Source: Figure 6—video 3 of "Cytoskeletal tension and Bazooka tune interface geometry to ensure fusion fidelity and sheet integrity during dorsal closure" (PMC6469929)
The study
In dorsal closure, the right and left flanks of the embryonic epidermis meet and fuse at the dorsal midline over the amnioserosa, the tissue between them. The authors film living Drosophila embryos and ask how the flanks, which are divided into segments, are matched and joined, and test what cytoskeletal tension and the polarity protein Bazooka do in this.

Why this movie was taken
It shows embryos with Bazooka unperturbed, as the comparison for embryos with Bazooka knocked down in the stripes. Utrophin GFP reports actin (apparently shown dark, in inverted contrast); nuclear RFP driven by engrailed-Gal4 (magenta nuclei) marks the posterior compartment of each segment, called a stripe; the unmarked regions between are interstripes. Dorsal view, anterior to the left, confocal projections. Two parts, labelled A and B, appear to play one after the other: in A yellow arrowheads point to the fusing interfaces, in B red arrows point to stripe boundaries. A clock in minutes is printed; whether it restarts for B is unsure. Scale bar 20 µm.

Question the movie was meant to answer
What happens to actin and to cell contacts where the two flanks meet, and how do the stripes of the two sides lie relative to each other over time?

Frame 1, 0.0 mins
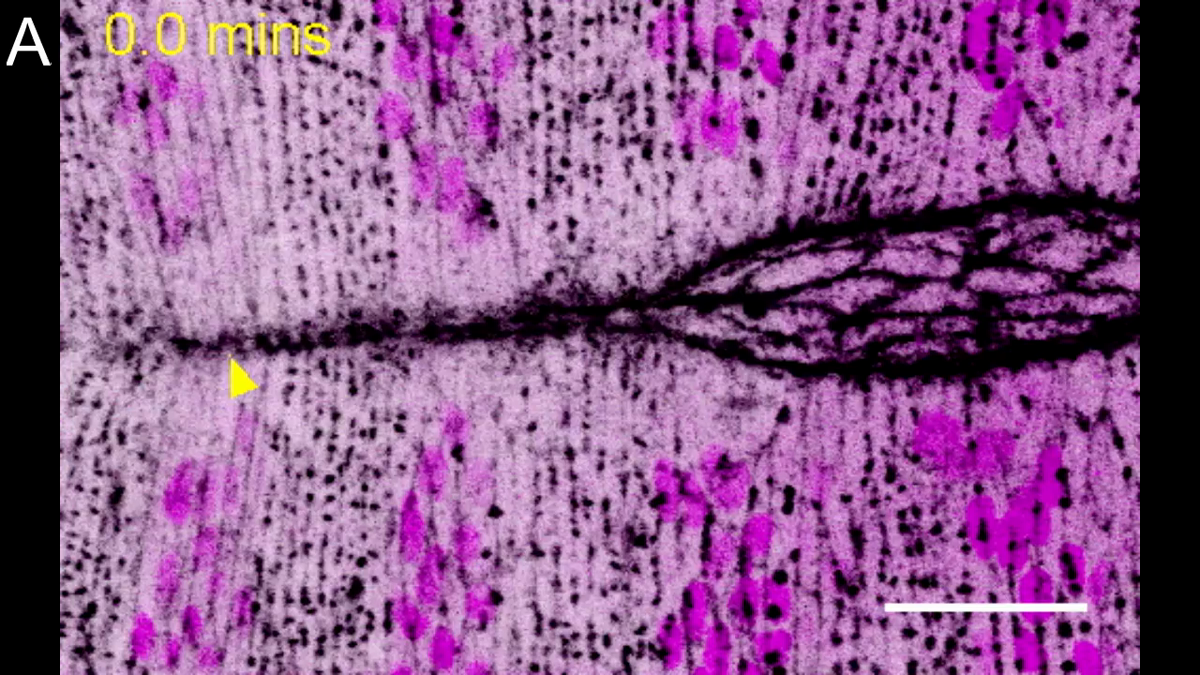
Dorsal closure is caught here partway through zippering. Two epidermal flanks are being drawn over the amnioserosa by actomyosin cables along their leading edges and by contraction of the amnioserosa. From other work, filopodia and lamellipodia from opposing edges then meet at the canthus, where the flanks converge, and help match segments before adherens junctions seal the seam. Bazooka (Par-3), which helps organise polarity and junctions, is unperturbed here, so this embryo sets the baseline for how actin and contacts mature and whether stripes meet their partners.

Posteriorly the eye-shaped opening remains, bordered by thick Utrophin-GFP-marked actin cables and filled with narrow amnioserosa cells stretched along the body axis. Anterior to the canthus the edges have already met in one actin-rich seam. Its actin thins and gaps around the arrowhead and almost disappears about 6 µm further forward; because zippering progresses from the canthus, older contacts have probably already dismantled their cable actin. The flank cells run long and parallel toward the midline, as expected of tissue stretched dorsally. Their actin puncta may be early hair or denticle precursors. Engrailed-marked nuclei form four stripes per flank, roughly opposite one another, but few lie near the seam, so precise matching there cannot yet be judged.

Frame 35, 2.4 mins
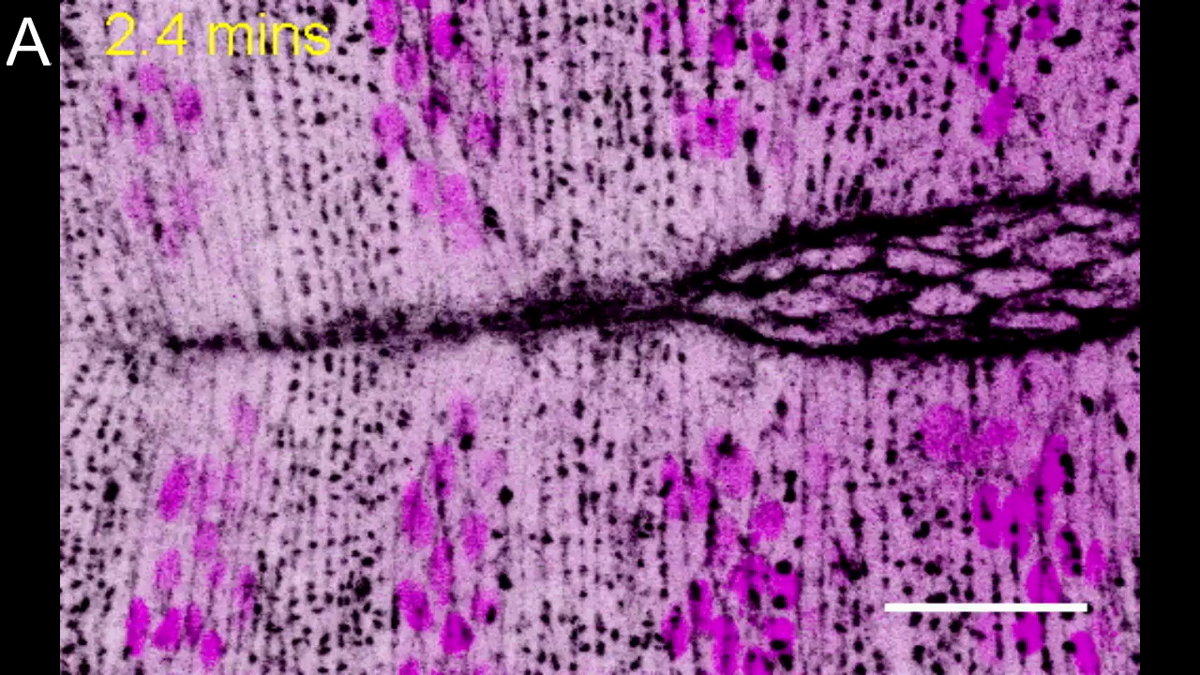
The embryo keeps closing from the canthus backward, and the tissue already fused behind it is narrowing toward the midline. At the second stripe, anterior to the canthus, engrailed-marked nuclei of the two flanks draw about 1.5–2 µm closer. Common drift cannot do this, so the cells beside the seam are probably shortening as soon as they are joined. Beside the opening, almost all the closing comes from the lower flank: its leading edge moves about 2 µm toward the midline, and the nearest marked nuclei follow by about 1–1.5 µm, so its front cells are stretched only slightly, if at all. The amnioserosa cells become slimmer, with thicker, clumped Utrophin-GFP-marked actin between them, consistent with apical contraction plus compression by the flanks. The canthus advances by a few micrometres, as expected of zippering.

The anterior seam stays beaded, with repeated foci at roughly cell-width spacing and clearer gaps between some of them. The fusing interfaces marked there lie well behind the canthus, so contact remodelling probably continues after the edges meet. The foci may be actin gathered at new junctions or remnants of the breaking cable; actin alone cannot tell. The engrailed stripes keep their roughly opposite positions along the body axis.

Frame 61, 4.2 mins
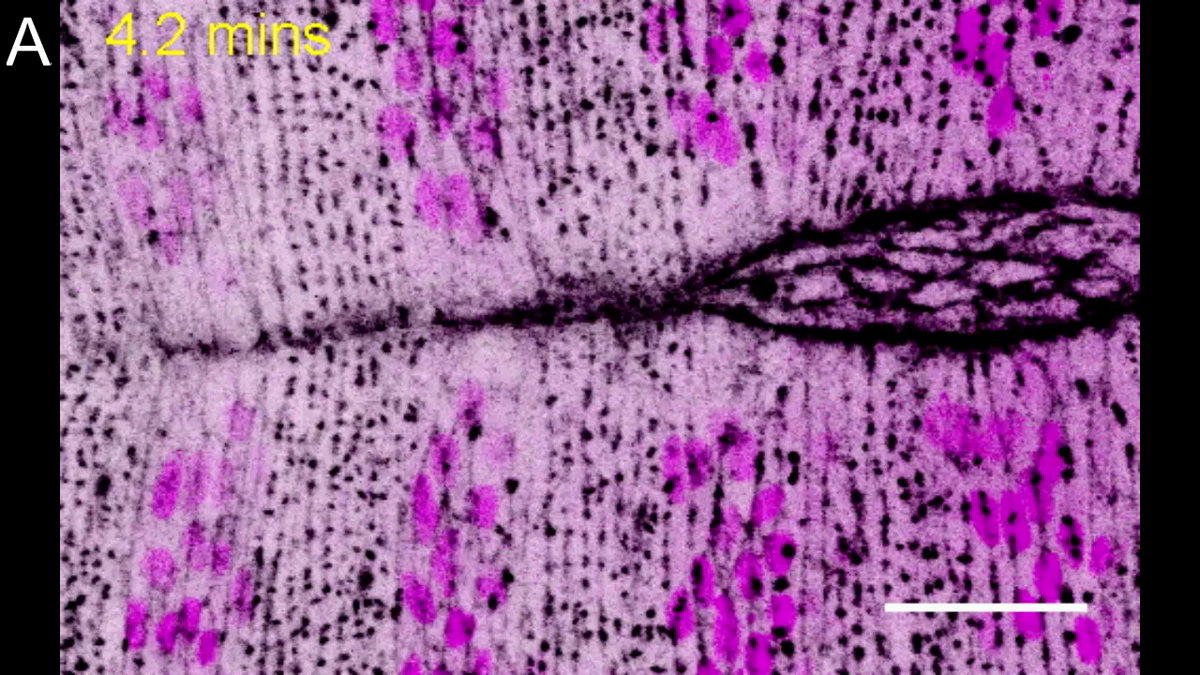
The seam is shedding the dense Utrophin-GFP-marked actin it inherited from the two leading-edge cables. The broad band behind the canthus becomes narrower and paler, and the older anterior seam is now a faint, partly broken line. This is what would be expected as cables disassemble and paired cells settle into ordinary contacts, although actin alone cannot show whether junctions are mature.

The canthus advances about 1–2 µm, and the lower edge again does most of the closing, moving about 1 µm. Its nearest engrailed-marked nuclei move at least as far, so the flank is feeding in tissue rather than stretching its front cells. At the fused second stripe, facing nuclei come another 1.5 µm or so closer, continuing the narrowing beside the seam. Short actin-rich contacts run from the lower cable into the flank, probably where it pulls on cell–cell junctions.

Among the amnioserosa cells beside the canthus, actin gathers into a compact, round dark focus, possibly a strong apical contraction or the start of ingression; its fate is not yet visible. Stripes stay roughly opposite without sliding.

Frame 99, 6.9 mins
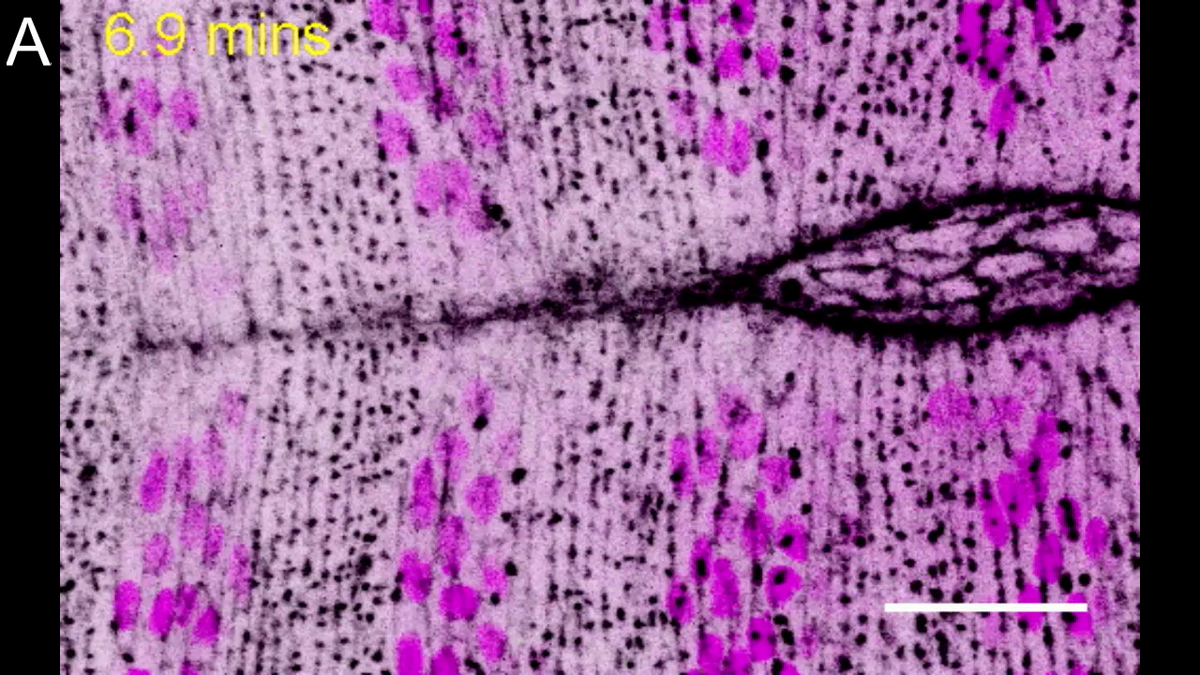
The embryo zippers faster in this interval. The canthus moves about 5–6 µm posteriorly in 2.7 minutes, and the two Utrophin-GFP-marked cables converge just behind it into a new, dense seam. Fusion has now reached the level of the third stripe, where the nearest engrailed-marked nuclei on both sides shift 1–2 µm toward the midline. Both flanks are therefore probably being drawn in here, although beside the opening the lower edge still does most of the closing. The third stripes face each other closely, but no marked nuclei lie at the seam, so exact matching remains unproven.

Actin now grades with contact age: thick at the canthus, frayed and punctate further forward, and faint and broken in the oldest seam. This strengthens the view that cables disassemble after fusion.

The compact amnioserosa focus persists and stays just ahead of the advancing canthus, so ingression is not shown. It may be a contracted cell pushed back by the converging edges.

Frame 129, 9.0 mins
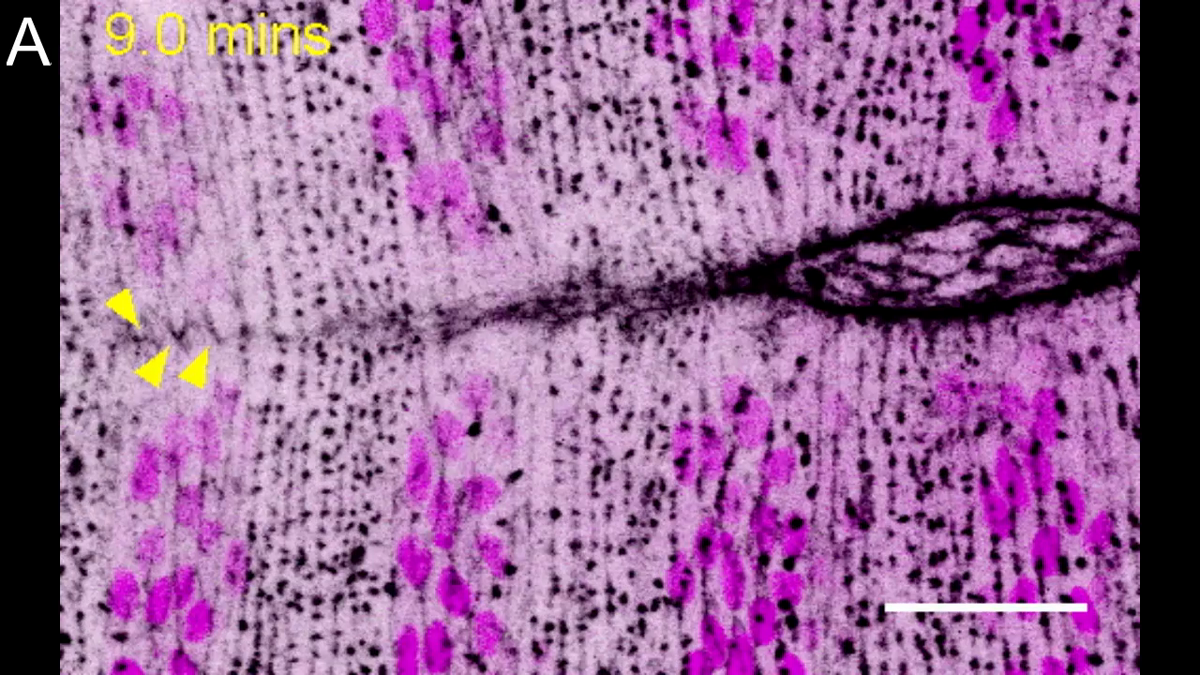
The oldest seam is now breaking up into individual contacts. Between the most anterior engrailed stripes, the faint line along the midline becomes a few short, oblique Utrophin-GFP-marked interfaces in a small zigzag, as the arrowheads indicate. As cable actin fades, tension along the seam probably falls, so paired cells no longer hold a straight boundary and can interdigitate, perhaps locking the flanks together. A few interfaces cannot show that this is general, and actin alone does not prove junction maturity.

Zippering slows, with the canthus advancing about 2 µm, yet the opening keeps shrinking. Its lower edge moves about 2 µm toward the midline and carries the nearest marked nuclei most of that way, while the upper edge moves less. The cables also converge posteriorly, as expected if a second canthus approaches from behind. The amnioserosa cells shrink further, and the compact focus again travels with the canthus. Facing stripes show no clear relative sliding.

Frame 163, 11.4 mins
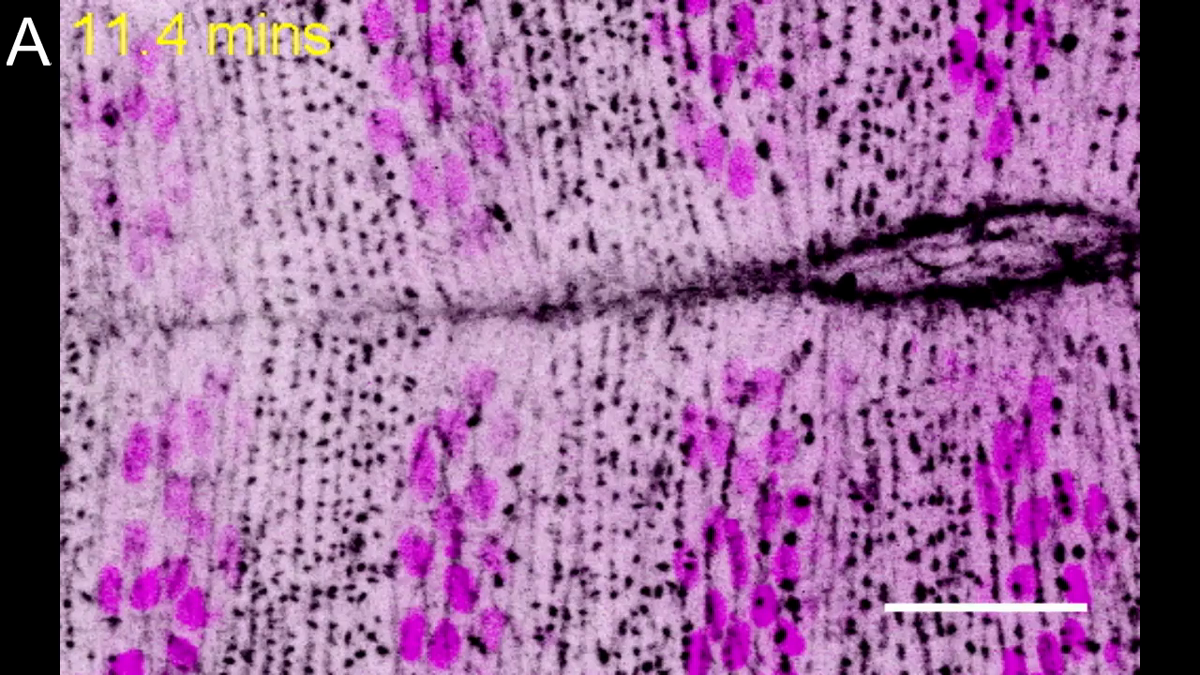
The amnioserosa is disappearing from view as the flanks close over it. Its Utrophin-GFP-marked cell outlines fade first beside the canthus, and only a few remain toward the posterior. The cells are probably contracting and sinking beneath the epidermis, although loss of junctional actin or movement out of the projected depth could look similar.

The canthus and its compact focus advance together by about 3 µm. The opening narrows by about 2 µm, again mostly from the lower edge, but engrailed-marked nuclei in the third and fourth stripes of both flanks now move 1–2 µm toward the midline. Both epidermal sheets are therefore probably feeding in tissue, rather than just stretching their front cells. The leading-edge cables become more ragged and clumped before contact, perhaps as edge cells reorganise actin.

Behind the canthus the seam keeps thinning. The anterior zigzag is no longer clear and has not visibly spread, so interdigitation remains tentative. Facing stripes stay roughly aligned.

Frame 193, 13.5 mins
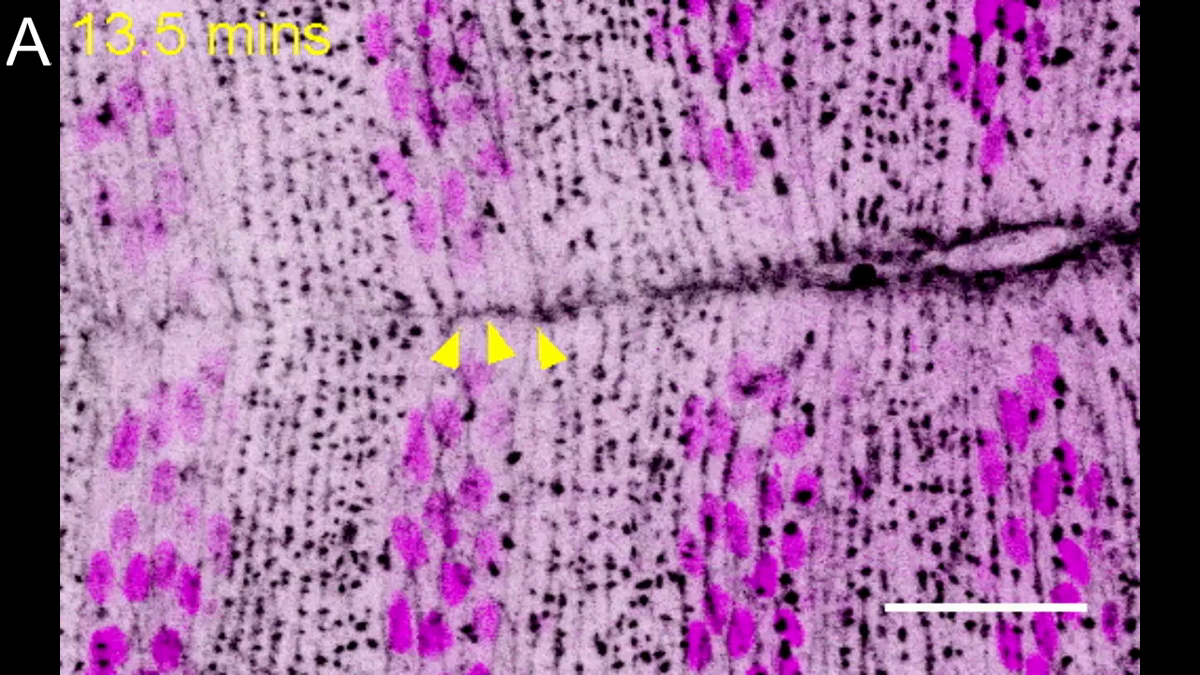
The embryo has almost sealed the visible opening, mainly in the last minute of this interval. The front end of the gap jumps roughly 10 µm posteriorly as the two cables collapse together, while the cables also converge behind it, leaving a small slit. Unlike before, the flanks now contribute almost equally: beside the opening each leading edge moves in by about 1.5–2 µm, and the fourth-stripe tissue of both flanks follows by a similar distance, so both sheets are feeding in. The amnioserosa's Utrophin-GFP-marked outlines have gone from the slit, consistent with the cells sinking, though loss of junctional actin would look similar.

The compact focus makes little net progress, edging forward and then slipping back, and is overtaken, ending up between the converged cables. This weakens my earlier idea that it is pushed along ahead of the canthus.

At the second stripe, where fusing interfaces are now marked, the broad actin smear has sharpened into short, slightly stepped contacts. A similar change occurred earlier at the anterior seam, so remodelling probably follows zippering posteriorly. Second-stripe nuclei remain face to face, without obvious sliding.

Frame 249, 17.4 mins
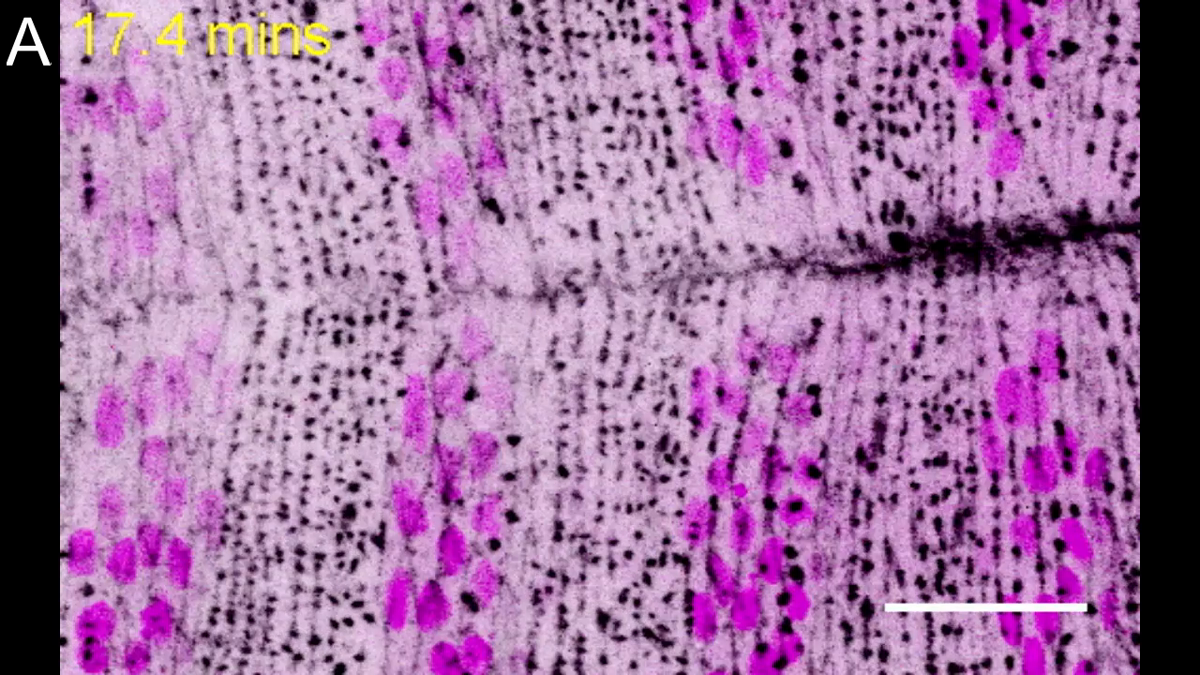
The embryo finishes closing the visible dorsal opening and starts turning its newest seam into ordinary tissue. The slit pinches into a thread by about 14.7 minutes and is gone by about 15.3. The two Utrophin-GFP-marked cables stay partly distinct, then blend into one thick, frayed band by 17.4. Cable actin therefore outlasts closure by minutes.

Ahead of that band actin is clearing: the front of the dense seam retreats about 10 µm posteriorly, leaving thin, broken contacts near the third stripe. This supports disassembly following zippering.

Facing nuclei of the second, third and fourth stripes approach by about 1.5–2 µm beyond a common drift of the field, while the first and third stripes move about 2 µm further apart along the body axis. Fused tissue is therefore probably narrowing across the midline and lengthening. Stripes remain opposite without clear sliding.

Between 13.8 and 14.1 minutes the compact focus appears to jump about 2.5 µm from the lower cable to the upper, then moves with the actin rods of the upper flank. A fixed part of either edge would not cross like this, so it may be a mobile body or an actin remnant pulled across, and my assignment of it to an amnioserosa cell is doubtful.

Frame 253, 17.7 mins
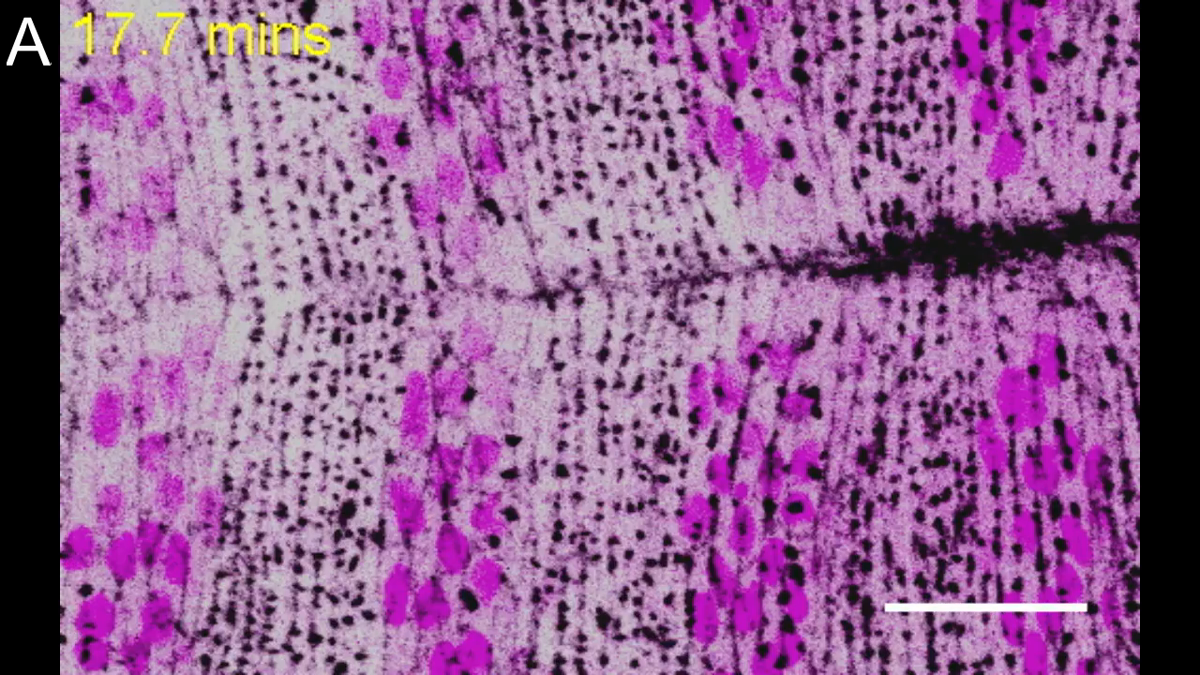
The embryo shows no resolvable tissue movement in these 0.3 minutes. The thick actin band of the newest seam, the thin contacts ahead of it and the engrailed-marked nuclei all hold their places. The Utrophin-GFP signal looks harsher across the whole field at once, which points to a change in contrast rather than new actin assembly. Visible closure was complete by about 15.3 minutes, so the slow step now is probably dismantling the cables and remodelling contacts, which takes minutes.

The oldest seam gives a better view of matching than the nuclei alone. At the posterior edge of the first stripe, a faint contact from each flank runs to the same small actin node on the midline, and the puncta-rich interstripe begins at nearly the same level on both sides. This suggests the two flanks' compartment edges meet within about a cell width there, although the marker does not outline the boundary itself.

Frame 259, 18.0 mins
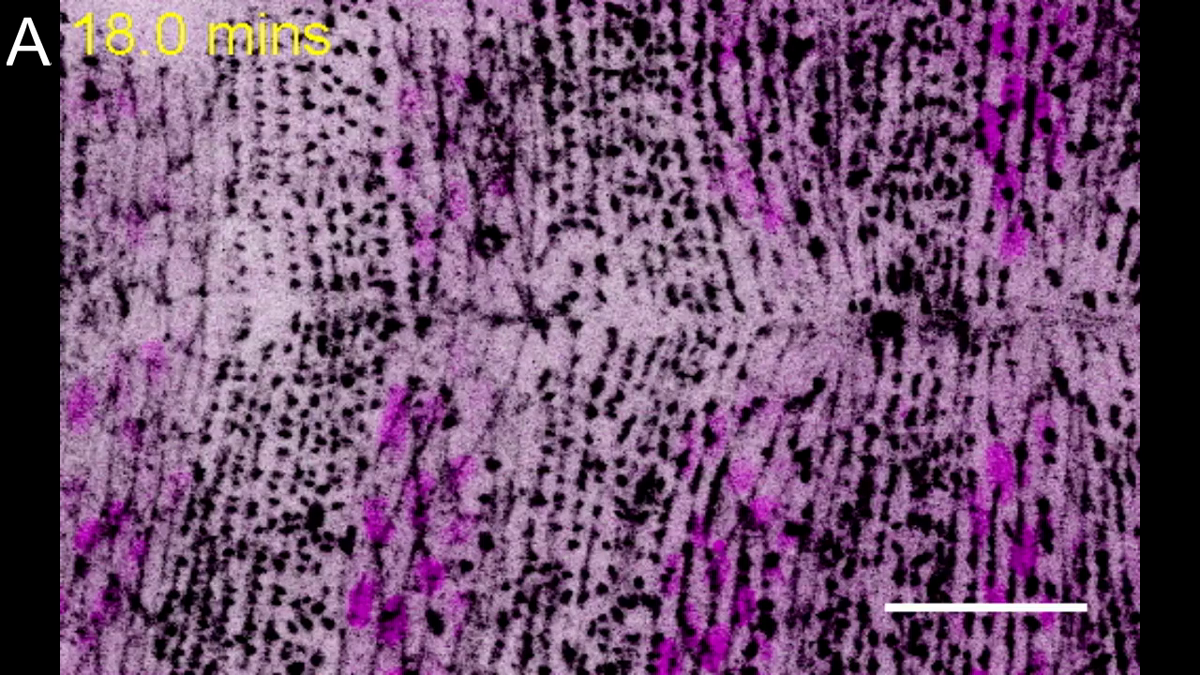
The embryo has now dismantled most of the cable at its newest seam, turning a thick Utrophin-GFP-marked band into a faint midline with scattered actin clumps. This is probably the end state of the clearing that followed zippering, but the jump is too large for the printed 0.3 minutes, since the cable had outlasted closure by minutes. The same nuclei and actin landmarks are recognisable, so an unrecorded interval is likelier than sudden collapse, and the rate cannot be read here.

The whole field has turned by about 6°, which carries the posterior seam about 8 µm and makes the midline run level; this is the embryo or the view rotating, not closure. Once that turn is discounted, the tissue is about 2% longer along the body axis and 2% narrower across the midline, so the relaxation after fusion has gone on in the gap. The compact focus persists, now touching actin rods of the lower flank, among residual clumps.

Anteriorly, puncta run nearly uninterrupted across the first interstripe. Behind the second stripe, contacts converge on a midline node, and stripes remain roughly opposite, supporting stable matching. The dimmer, narrower nuclei may reflect a different projection or focus.

